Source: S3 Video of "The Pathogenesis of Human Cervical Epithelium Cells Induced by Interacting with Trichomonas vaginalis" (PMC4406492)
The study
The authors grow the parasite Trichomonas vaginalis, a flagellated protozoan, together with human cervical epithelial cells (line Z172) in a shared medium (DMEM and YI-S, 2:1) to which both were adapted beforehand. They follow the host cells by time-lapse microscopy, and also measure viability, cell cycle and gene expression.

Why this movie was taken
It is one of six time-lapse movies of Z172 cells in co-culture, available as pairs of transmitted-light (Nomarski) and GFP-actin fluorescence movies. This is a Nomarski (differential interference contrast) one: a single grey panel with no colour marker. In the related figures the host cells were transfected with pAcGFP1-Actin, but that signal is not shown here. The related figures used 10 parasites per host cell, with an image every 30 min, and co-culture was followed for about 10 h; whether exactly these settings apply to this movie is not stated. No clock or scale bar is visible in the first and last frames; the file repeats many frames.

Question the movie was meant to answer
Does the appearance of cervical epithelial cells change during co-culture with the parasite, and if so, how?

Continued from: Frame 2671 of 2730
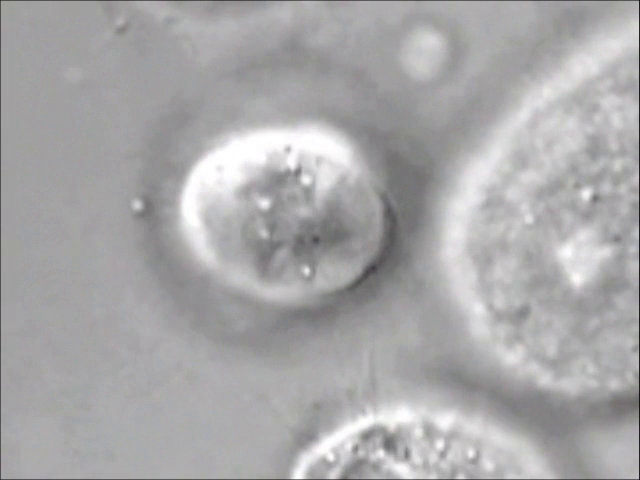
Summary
Z172 cells stay flat while adhesions and cell contacts balance actomyosin tension; co-culture was followed by loss of that balance. No clock is visible, so times are frame numbers. At 79, three hosts are spread and abutting, and the central one then extends a lamella. *T. vaginalis*, identified by flagella-like filaments (from about 251) and amoeboid crawling, arrives from about 186. As it touches, the lamella retracts and the central host parts from the lower one (by about 300). Parasites crawl over and between hosts with brief, reversible adhesion (403–427). By 469 the central host blebs along its lower and free flanks, and by 781 it is a compact mound. Blebs then fill, retract and re-form past 2000, probably because contraction keeps pressurising a cortex that detaches and partly rebuilds. A parasite docks from about 1046 and moves off by 1411, but blebbing also continues without visible contact. Blebbing stops at about 2116, and by 2671 the central cell is a smooth, compact oval. The right host retracts and rounds without blebbing; the lower host draws in and develops cavities. No lysis is visible.

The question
Yes: host appearance changes markedly. Flat, adjoining cells (79) retract and separate, and the central one withdraws its lamella, blebs for a long period (469–2106; clearest at 1297) and ends smooth and rounded (2167–2671). The neighbours change more mildly: gaps open between hosts, the right cell's margin rounds and the lower cell forms cavities. Rounding, gaps between cells and loss of focal adhesions are also reported for HeLa cells with this parasite (PMC9696988). The movie answers clearly that form changes, and how, but only partly whether the parasite causes it: retraction begins as it arrives, but this is one event, few hosts are in view, and all six movies are co-cultures. The opening card calls the process apoptosis. Blebbing and shrinkage fit, but the nucleus does not visibly fragment and no death marker is shown. An abrupt change of image brightness and contrast at about 1519 limits what can be read across it.

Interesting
First, the central cell's blebbing outlasts sustained parasite contact, then stops (2076–2116), soon after one more brief visit. In the paired actin movie its bright actin arcs become even as it stops. A self-sustaining response, secreted factors or energy loss could explain this. I am confident of the sequence, not its cause. Parasite-conditioned medium, myosin inhibition, an ATP reporter and a membrane-impermeant dye would help, and washing parasites away would test recovery.

Second, neighbours sharing one medium respond differently: the central cell blebs while the right stays smooth (1297, 1519). The other Nomarski movies differ again, with large vacuoles in one and a single persistent balloon in the other. Contact history, cell-cycle stage or adhesion strength could matter. The difference is clear, but few cells are seen. Tracking contacts per cell with cell-cycle and adhesion reporters, across many hosts, would test this.

Third, a probable parasite spreads a smooth lobe into a host junction, then withdraws, exposing a gap (403–469). In the paired movie, host actin filled that site before and has left it by 469. The hosts begin to part as the parasite arrives and before its lobe spreads fully, so the lobe may fill a space they are leaving, while contact or proteases may start it. I am fairly sure of the order, not the cause. Labelled parasites imaged with E-cadherin-tagged hosts, with and without protease inhibitors, would test it.

